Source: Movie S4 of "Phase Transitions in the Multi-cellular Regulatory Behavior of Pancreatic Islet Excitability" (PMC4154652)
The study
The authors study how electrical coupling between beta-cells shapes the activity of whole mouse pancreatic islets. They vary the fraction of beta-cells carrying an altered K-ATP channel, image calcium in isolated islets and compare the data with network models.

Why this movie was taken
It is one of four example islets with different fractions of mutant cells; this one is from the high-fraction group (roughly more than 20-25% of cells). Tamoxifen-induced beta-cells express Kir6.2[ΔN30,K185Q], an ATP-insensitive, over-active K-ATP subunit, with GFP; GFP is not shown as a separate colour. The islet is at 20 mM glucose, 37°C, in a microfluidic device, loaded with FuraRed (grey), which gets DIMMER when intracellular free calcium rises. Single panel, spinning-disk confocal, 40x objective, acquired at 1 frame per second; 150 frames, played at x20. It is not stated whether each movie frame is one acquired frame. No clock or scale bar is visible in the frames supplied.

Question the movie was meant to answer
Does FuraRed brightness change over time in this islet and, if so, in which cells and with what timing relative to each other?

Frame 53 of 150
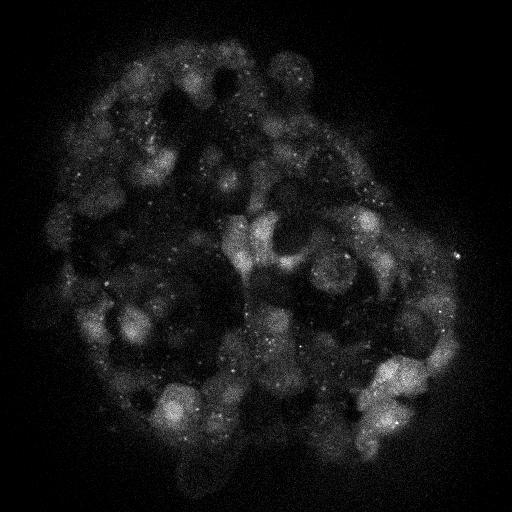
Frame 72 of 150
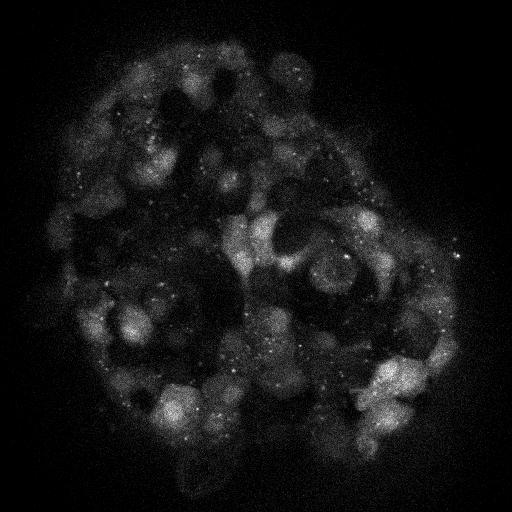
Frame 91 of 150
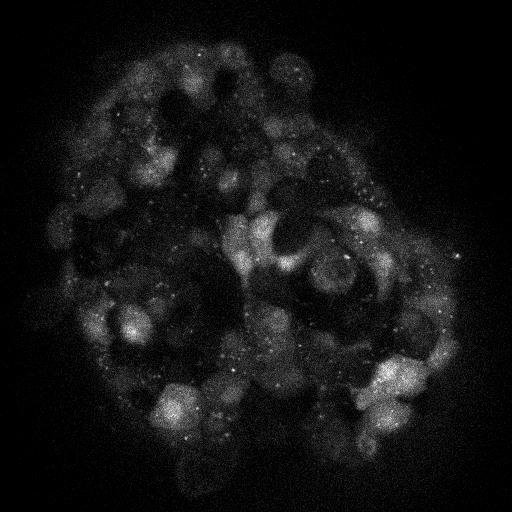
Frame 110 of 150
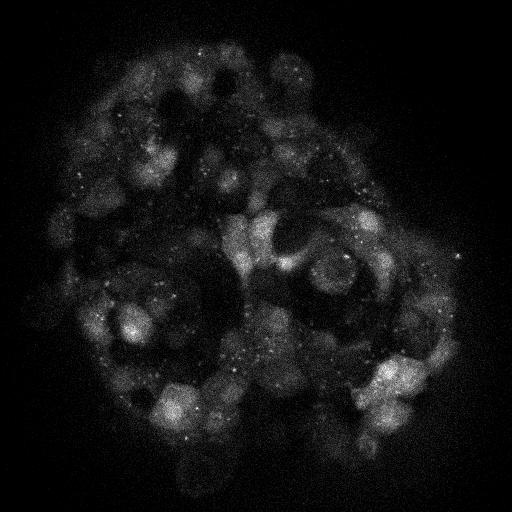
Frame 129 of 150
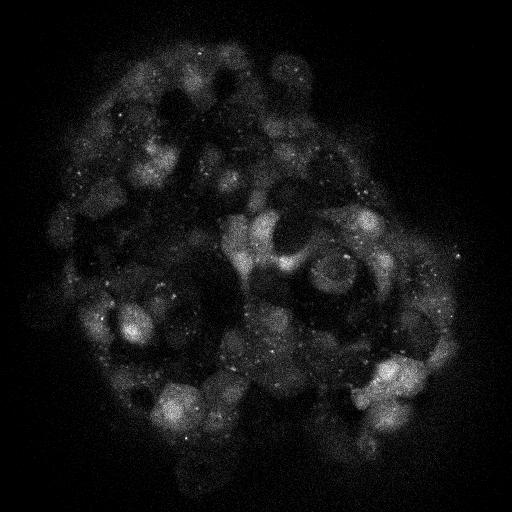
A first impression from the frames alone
One well-stained cell stays flat while its neighbours fire around it three times. Notes: FuraRed in this bright, well-outlined cell is constant during all three events, and signals appear on both sides of it. It is bright enough that a comparable dip would have been seen, and its stability is an internal control against a lamp or focus artefact. Inference: it could be a mutant beta-cell clamped by open K-ATP channels, an uncoupled cell, or an alpha- or delta-cell. If it is a coupled mutant, it would be expected to drain its neighbours, yet they still fire, and the signal must pass around it, above it or below it.

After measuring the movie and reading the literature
Bright islet cell stays silent as neighbours fire
In an islet where many cells carry a silencing potassium channel, one bright edge cell shows no clear calcium signal during three brief bursts in cells beside it; silent bright cells are common in this islet (16 of 22), why this one is silent is untested, and the paper's activity map colours it as active.

Untested first: the movie has no GFP plane, hormone stain, coupling test or high-potassium step, so why this cell is silent cannot be told.

What is seen is one cell in one movie. A bright polygonal cell on the lower-left rim stays almost level in 3 of 3 bursts of its neighbours, near frames 53-54, 91 and 136-137. Single-frame changes run from +0.6 to -1.4%, within its event-free range, while neighbours lose 14-57%. One result leans the other way: averaged over the six event frames it falls 0.45%, at the 5th percentile of shifted frames. That could be scattered light or a very weak dip; a 1% dip would have stood out. Event maps show a hole following its outline, and one equally bright cell elsewhere drops 33%. Drift, saturation, duplicates and lamp flicker do not explain it.

Two details of the first account change. The right-hand neighbours I measured each join only 2 of 3 events. Left and right start within one frame in 3 of 3 events, with a changing leader; no other circular shift aligns all three, though I chose the cells after seeing the events. A dim strip over the top fires in 3 of 3, so part of the route is in the plane, but its trace is noisy.

The cell is ordinary for this islet: 16 of 22 bright cells are flat here, against 2/28, 5/30 and 0/22 in Movies S1-S3, one islet each. The paper expects sparse activity with many mutants. Rare flat cells also fit known non-responding edge cells in wild-type islets. The paper's Figure S4 finds GFP-positive cells no quieter than GFP-negative ones, so silence does not reveal genotype, and whether it drains its neighbours is untested.

One discrepancy deserves notice. Figure 2B IV shows this islet and colours this cell active. Methods use a variance threshold set from one hand-picked quiet cell. In my copy, this cell's variance is 1.05 times frame-to-frame noise. A dim or mid-bright reference lets 8-15 of 16 flat bright cells pass; a bright reference lets 0-1 pass. The raw rule also finds 8 of 8 clear dippers, and noise normalisation, which removes the flat cells, loses dippers. So a bright-cell false positive is plausible for this islet, not shown. The figure covers 300 s and the frame interval is unresolved, so the cell may have fired outside the movie. The raw recording, its GFP plane and a high-potassium step would decide.

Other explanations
1) GFP bleed-through or insensitive dye. Excitation at 488 nm and emission 580-655 nm allow some; hiding a 30% dip below 1% needs over ~95% static signal. ~8%; untested without GFP or high potassium. 2) Persistently high calcium: it should be dim, but is among the brightest; ~3%; loading differences are a caveat. 3) Lamp or focus artefact: excluded by the outline-shaped hole and stable islet mean; whole-frame dropouts exist in S1 and S2 but not S4. 4) Weak real dip under ~1%: not excluded; matched test borderline (5th percentile). 5) Left/right coincidence by chance: unlikely (1 alignment in 150 shifts), but only three events and cells chosen post hoc; a shared paracrine or mechanical trigger is not excluded. 6) It fires outside the movie: Figure 2B plots 300 s, the movie has 150 frames and its interval could not be fixed.

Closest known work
Nearest opened: PMC4154652 (source): residual small active clusters among silent cells in the same islet; what is left as new is one traced silent cell beside three bursts, and the mismatch with its Figure 2B IV mask. PMC5040430 (opened, passages): same mutant, ~50% GFP, Rhod2, activity depends on coupling; no such single cell in passages read. PMC4390334 (opened, passages): wild-type mouse islets have about 4-5% non-responding cells, typically at the edge, glucagon-positive; matches rim position; no bursts around a traced cell. PMC8031451 (opened, passages): model where silencing one cell leaves the rest synchronised; theory only. PMC5031557 and PMC5743929: abstracts only, not opened.

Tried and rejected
Frame clock from Figure 2B traces: S4 best r -0.45 to -0.68, candidate was slow fading; S3 at 2 s per frame within null, 1 s per frame -0.70 without a null. First comparison with S1/S2 was inflated by dropouts and redone. My earlier reading that the mask mainly follows brightness was too strong: raw variance finds 8/8 dippers too, depends on threshold and reference cell (0-16 of 16 flat cells), and noise normalisation loses dippers. Variance/brightness squared was useless (0-1 of 8 dippers). The 1% SD cut favours bright cells, so only bright cells were compared. One script failed.

